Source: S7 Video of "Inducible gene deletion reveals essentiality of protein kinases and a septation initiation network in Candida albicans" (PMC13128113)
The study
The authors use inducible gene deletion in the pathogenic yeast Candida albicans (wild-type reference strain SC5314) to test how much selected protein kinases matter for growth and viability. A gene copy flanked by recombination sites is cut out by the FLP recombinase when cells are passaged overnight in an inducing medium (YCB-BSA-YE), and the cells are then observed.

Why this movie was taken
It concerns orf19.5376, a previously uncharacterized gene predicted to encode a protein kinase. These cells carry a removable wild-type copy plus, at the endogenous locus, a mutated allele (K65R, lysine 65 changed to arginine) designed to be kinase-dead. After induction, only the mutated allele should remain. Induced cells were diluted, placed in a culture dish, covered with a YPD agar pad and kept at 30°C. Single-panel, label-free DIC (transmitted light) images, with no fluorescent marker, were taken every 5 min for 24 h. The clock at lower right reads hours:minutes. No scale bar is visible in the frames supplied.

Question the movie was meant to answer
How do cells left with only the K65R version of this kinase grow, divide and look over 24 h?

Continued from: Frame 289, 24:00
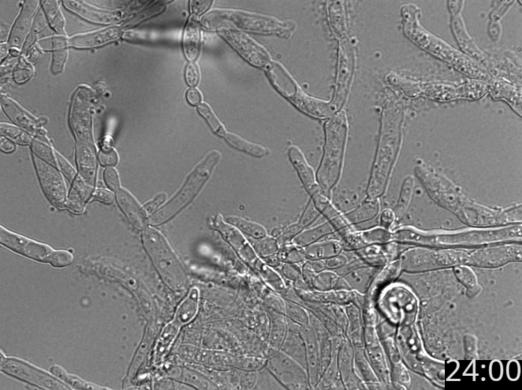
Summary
*Candida albicans* proliferates by polarizing secretion to a bud, dividing the nucleus, sealing the neck with a septum and separating. The founders rest at 00:00, swell, and bud between 02:05 and 03:10, so growth machinery works at first, probably helped by inherited wild-type kinase. By 06:25 their descendants stay joined as branching chains of progressively longer cells, still budding about every 60–90 minutes. The first clear collapse comes at 07:05–07:10, when an apical cell with a new tip bud becomes a granular remnant, and at 08:20–08:25 a whole filament, founder included, pales at once. Until 16:20 death spreads branch by branch, often at a budding tip and with joined cells paling together, which suggests weak walls and perhaps unsealed septa. Survivors keep polarizing quickly: one Y-shaped lineage, which entered from outside the field, buds repeatedly from 13:20, recoils and stops abruptly at 17:00, then loses its vacuoles between 21:05 and 24:00. Late filaments at the field's edges also fail suddenly, at 23:00 and 23:45, one with partial recovery. Emptied branches show no regrowth, and most visible cells end pale and granular.

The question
Largely answered. The movie clearly shows how the induced cells behave: they bud, stay attached, elongate into irregular, branched pseudohyphal chains and mostly die, rather than arresting at the outset. Frames 00:00, 09:00, 13:45 and 24:00 show founders, long chains with early deaths, growth beside emptied cells, and a largely dead colony. Frames either side of 08:25, 09:50, 10:50 and 15:30 catch collapses. Companion movies supply the comparison: wild-type and control cells fill the field as yeast by about 10 hours, full-deletion cells elongate, chain and die like these, and cells in which the kinase is depleted through an auxin-inducible system elongate sooner, as expected if inherited protein supports the early divisions here. K65R therefore behaves like loss of the gene, so catalytic activity is probably essential. Limits remain: excision and K65R protein levels are not visible, only a few lineages are followed, and several dying filaments came from outside the field.

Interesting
1. Cells often collapse while making a new bud (07:10, 08:25, 09:25, 12:40, 23:00). Remodelled wall may be too weak for turgor. Timing moderately sure, cause less so. Test by adding sorbitol, imaging with propidium iodide and a chitin stain, and scoring rupture against bud stage in controls.

2. Joined cells deflate within a single five-minute interval (08:20–08:25, 09:45–09:50, 10:45–10:50, 15:25–15:30), as if they share cytoplasm through incomplete septa. Cells lacking the septum enzyme Chs1 also form septum-less chains that lyse (PMC2271054). Sure of the synchrony, less of continuity, because overlap hides connections and apparently unlinked chains sometimes fail in the same interval (09:50, 17:00). Test with septin and nuclear markers, calcofluor, electron microscopy, and photobleaching of cytosolic GFP across junctions.

3. Some filaments recoil suddenly without bursting (Y-shaped lineage and left filament at 17:00, left-edge newcomer at 23:00), and the last two partly refill. This may be a small leak that reseals, though a shared disturbance could contribute. Clear vacuoles are no proof of survival, since they outlasted collapse by about five hours in the upper-right chain. Moderately sure of the recoil, low confidence in the cause. Test with one-minute imaging, vacuolar-membrane and viability dyes, and continuous medium flow, with controls.

